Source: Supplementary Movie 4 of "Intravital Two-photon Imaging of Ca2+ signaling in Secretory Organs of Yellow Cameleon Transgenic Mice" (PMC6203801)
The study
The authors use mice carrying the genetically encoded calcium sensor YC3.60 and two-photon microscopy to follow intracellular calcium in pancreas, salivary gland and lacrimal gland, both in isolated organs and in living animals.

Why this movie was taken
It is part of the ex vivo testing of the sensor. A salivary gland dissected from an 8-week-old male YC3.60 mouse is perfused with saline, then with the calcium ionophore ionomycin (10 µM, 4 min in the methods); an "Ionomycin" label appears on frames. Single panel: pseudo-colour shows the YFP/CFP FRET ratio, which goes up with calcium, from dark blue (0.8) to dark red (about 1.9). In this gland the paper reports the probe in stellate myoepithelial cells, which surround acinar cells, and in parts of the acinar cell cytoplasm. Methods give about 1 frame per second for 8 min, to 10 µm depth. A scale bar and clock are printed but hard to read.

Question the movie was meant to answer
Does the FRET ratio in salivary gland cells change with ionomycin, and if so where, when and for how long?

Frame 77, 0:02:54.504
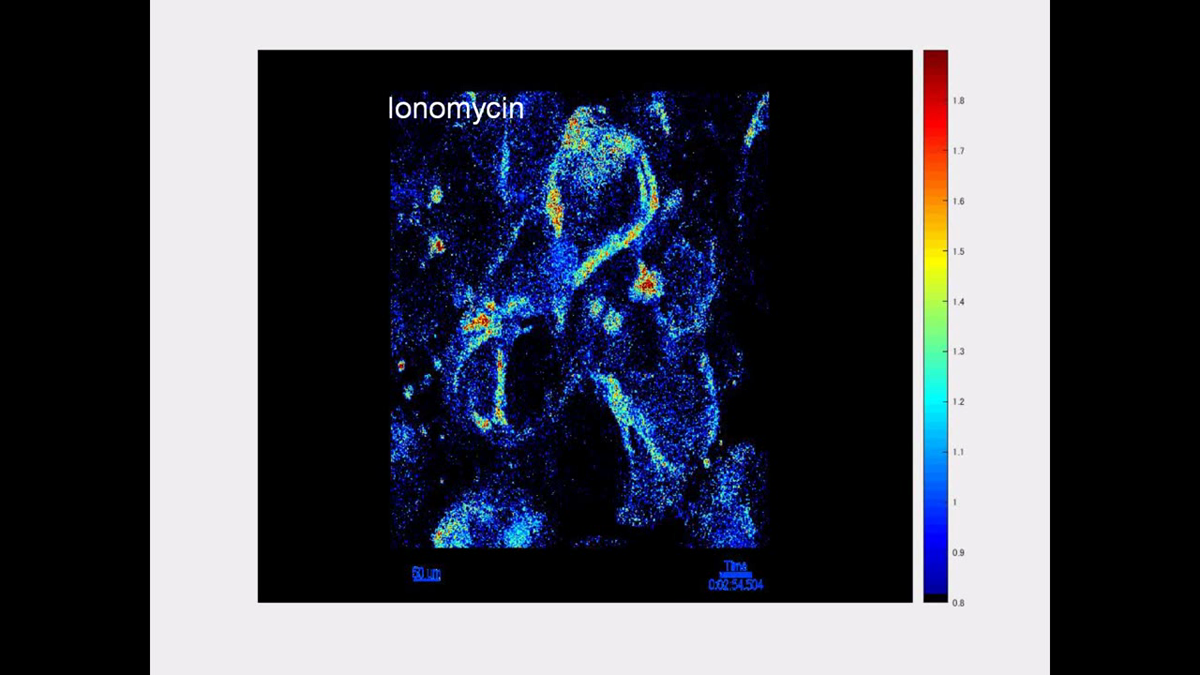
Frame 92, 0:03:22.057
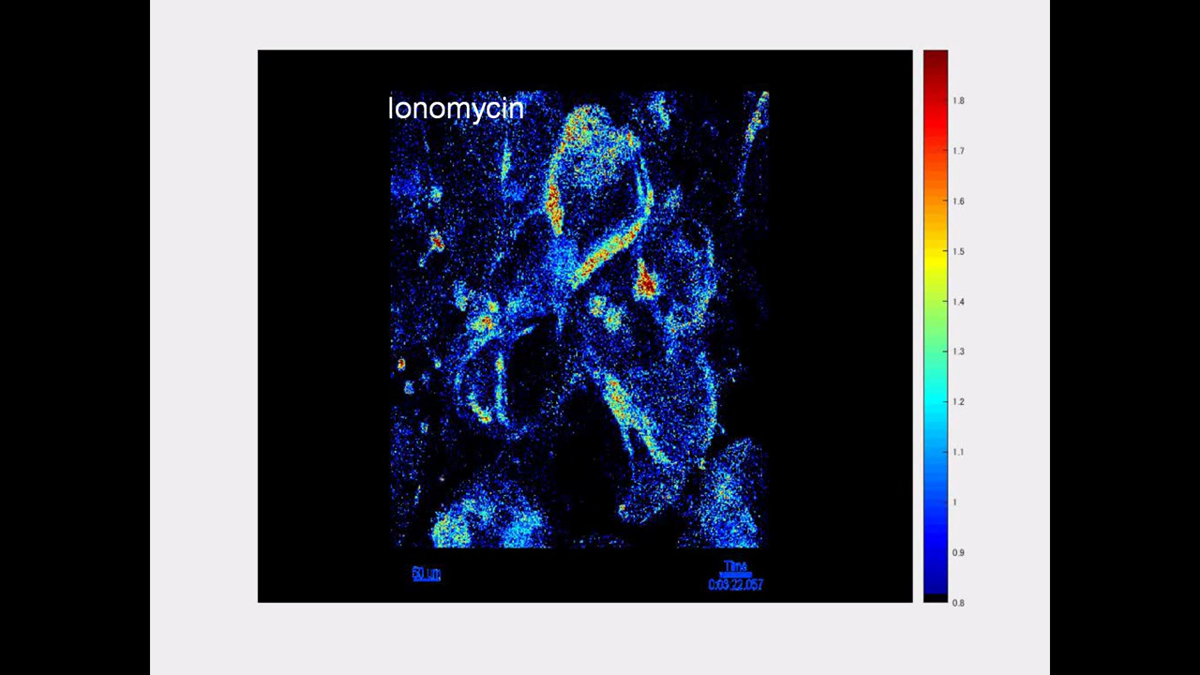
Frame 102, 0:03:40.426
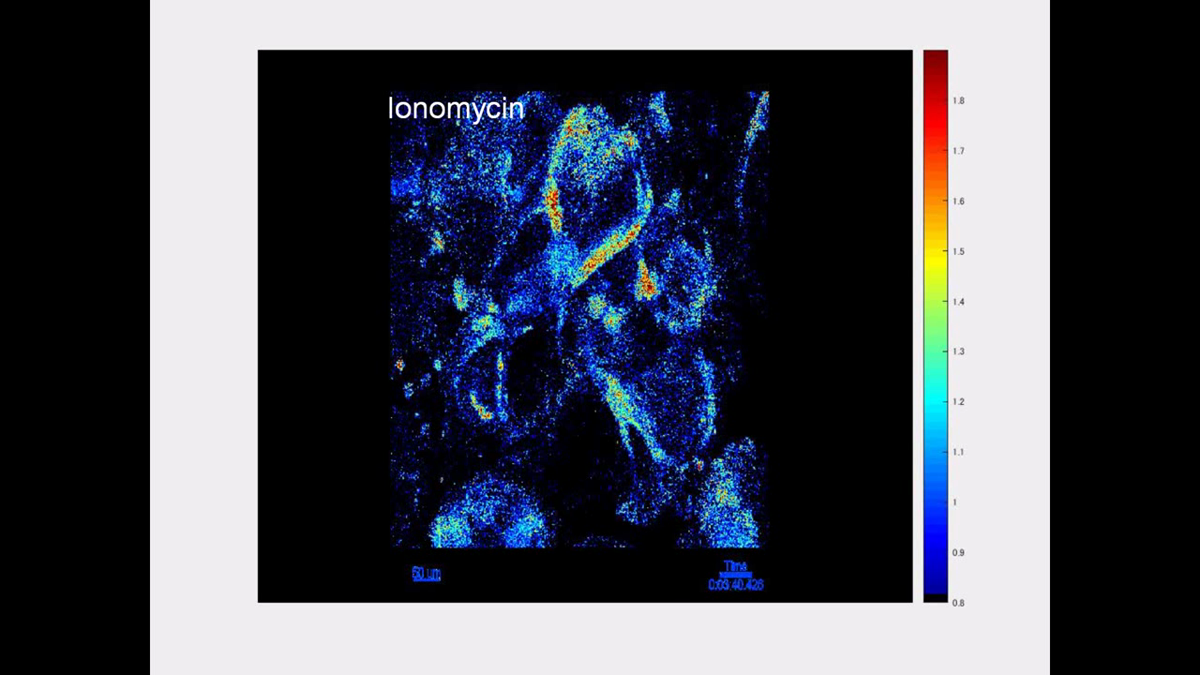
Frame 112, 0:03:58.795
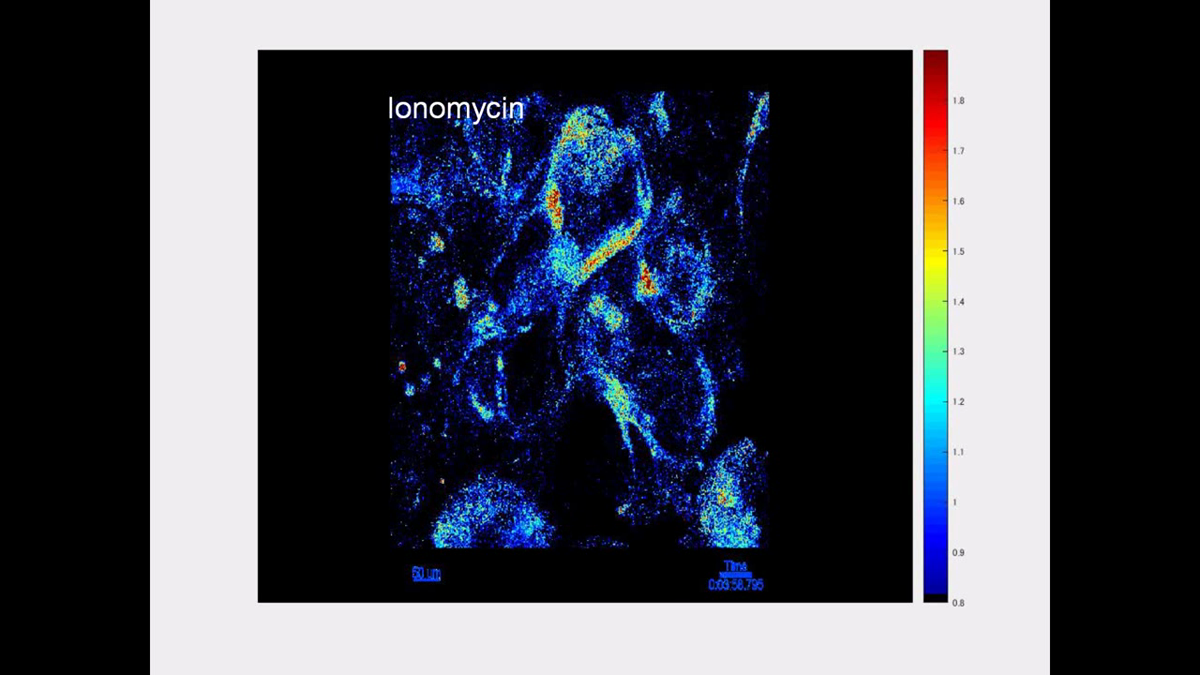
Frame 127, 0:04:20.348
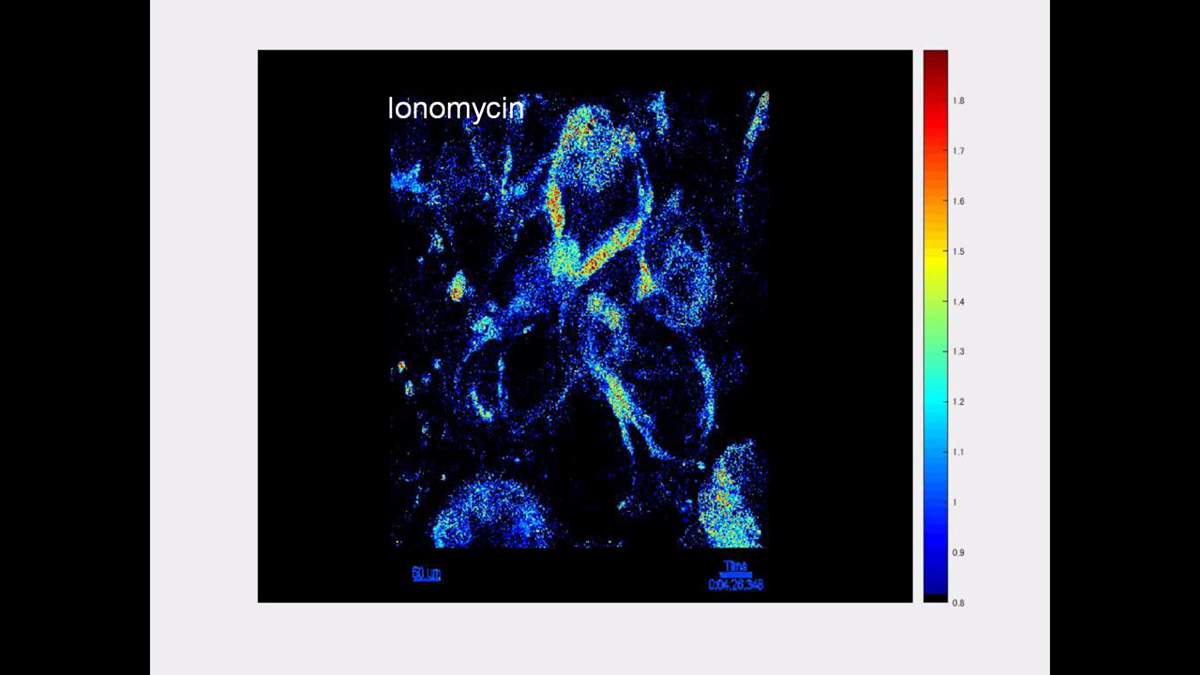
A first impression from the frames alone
Reversed calcium order: the body loads minutes after its arms, then stays highest to the end. Frames: the body reads about 0.9-1.0 when adjoining arms have already jumped, climbs stepwise from about frame 112, overtakes the diagonal arm by about frame 190 and holds about 1.6-1.7 at its core to frame 252 while that arm falls to 1.2-1.3. Knowledge: an ionophore enters all membranes, so a thicker volume should load more slowly, but size alone does not obviously explain a higher final level. Inference: weaker extrusion, a nuclear or mitochondrial contribution, calcium overload, or a separate cell.

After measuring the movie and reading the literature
One slow blob, possibly a neighbouring cell
After a calcium-raising drug, one blob in one mouse salivary gland gains signal about a minute and a half more slowly than the two bright strands beside it and ends brighter than both; it may be a different cell and not the centre of the same one, but this was not tested.

Ionomycin carries calcium through membranes, so one bathed cell should fill fairly quickly and its cytosol should even out. The first reader saw a central blob lag behind the strands that meet at it and end brightest, and read it as a cell body loading after its own arms.

Whether blob and strands are one cell could not be tested: there is no membrane label, z-stack or raw channel.

What is seen, in 1 blob in 1 movie: it rests at 0.95 and its two neighbours at 1.13 and 1.21. Both strands reach half-rise at images 15-16, the blob at 24-26, about 75-90 s later. It passes the diagonal strand around frames 153-173 and the upper one around 178-198, and ends at 1.57 against 1.18 and about 1.38. It begins to rise nearly with them, so it is slow more than late. The 'steps' are duplicate frames.

The resting difference is the best evidence for two cells. It stands for two minutes before drug, whereas 2 of 2 lacrimal stellate cells show no more than 0.05 between hub and arm. A dark gap parts blob and diagonal strand in 2 of 4 height bands, and the left limb hardly responds.

Several measurements go the other way. The other 2 bands show no gap, and half-rise grades from the strand's value to the blob's over roughly 10 px at the lower contact. In 1 of 2 lacrimal cells the hub also lagged its arms, though a dim neighbour overlaps it; in the other, hub and arm rose together but the hub ended higher. Neither showed the whole pattern. Only 2 of 9 other objects here were slow, both perhaps moving into plane, and 2 of 3 acini were not slow, so an acinar identity is unsupported. Tissue moves throughout, and a new lobe joins the blob after image 36.

A separate, slower cell remains the most likely account, at about 60%, ahead of motion (20%) and a true slow soma (13%). Why it is slow is untested.

Fig 4A shows the blob before drug but follows other regions. The paper already reports sustained acinar and transient myoepithelial responses with nearly equal onset. What is left as new is one unfollowed slow blob. Membrane-labelled z-stacks with separate YFP and CFP traces would decide.

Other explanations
1. Motion or change of plane as main cause, about 20%. FOR: right triangle falls from 1.6 to 0.97 as its dark fraction goes from near 0 to 0.3; upper-left cell emerges from 93% dark pixels; diagonal arm moves about 12 px, 5 px of it before or at drug onset; a new lobe appears on the body with half-rise 34-38. Methods describe 2-µm steps to 10 µm, reconstructed, so images may be projections (inference). AGAINST: a low-noise blob is already there at rest and brightens smoothly at images 16-28 with field shift of about 2 px. 
2. Soma of the same myoepithelial cell, slow through volume, nucleus or extrusion, about 13%. FOR: convergent geometry, contact without gap in 2 of 4 bands, graded half-rise near the lower contact, and lacrimal cell 1, where hub boxes half-rose at images 29 and 32 against 23-25 in arms, about 20-45 s (a dim neighbour overlaps that hub, the tissue drifts, and the half-rise map reads 21-26 there). AGAINST: resting step; lacrimal cell 2 hub and arm traces agree at the 4-image sampling. 
3. YFP clipping, background or bleaching, about 5%. FOR: body is least noisy at rest (pixel SD 0.06; left limb 0.11). AGAINST: clipping alone would not delay half-rise. Untestable without raw channels. 
About 2% other.

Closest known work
Nearest: PMC6203801 (source, opened). Same gland, drug and field; already reports that cell types differ in time course (sustained against transient). Left as new: only that one unfollowed blob is slow and ends above its two neighbours. 
PMC8626846 (passages opened): cultured lacrimal myoepithelial cells, oxytocin; no ionophore body/arm order in the passages. 
PMC10657463 (passages opened): sweat gland myoepithelial cells do not all contract at once; contraction, not ionophore loading. 
PMC9913253 (passages opened): sharp sustained ionomycin rise in one tumour line, different kinetics in another; different tissue. 
PMC4264150 (passages opened): cameleon imaging of pancreatic acini with acetylcholine; no ionophore case in the passages. 
Eight searches (titles and abstracts only) showed no report of a stellate soma loading after its processes under ionomycin; this is a limited search.

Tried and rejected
Fixed diagonal-arm region: 70% dark at the first image because the arm moves; replaced by ridge tracking. Duplicate frames explain the steps. My earlier statements that the rim is earlier on all sides and that no gradient comes from the arms were too strong: left and lower edges are earlier, the right edge and top are not, and the lower contact is graded. My earlier statement that the lacrimal hub and arm agree within one image was too precise: the numeric half-rise of hub 2 and hub 3 failed because of masked pixels. The gap search failed for images 44-50 because the arm left its window. Pixel noise cannot replace raw channels. The printed bar (about 28 px for '50 µm') gives a blob about 40 µm across, large for a myoepithelial soma, but the label is hard to read and little weight is given to it.

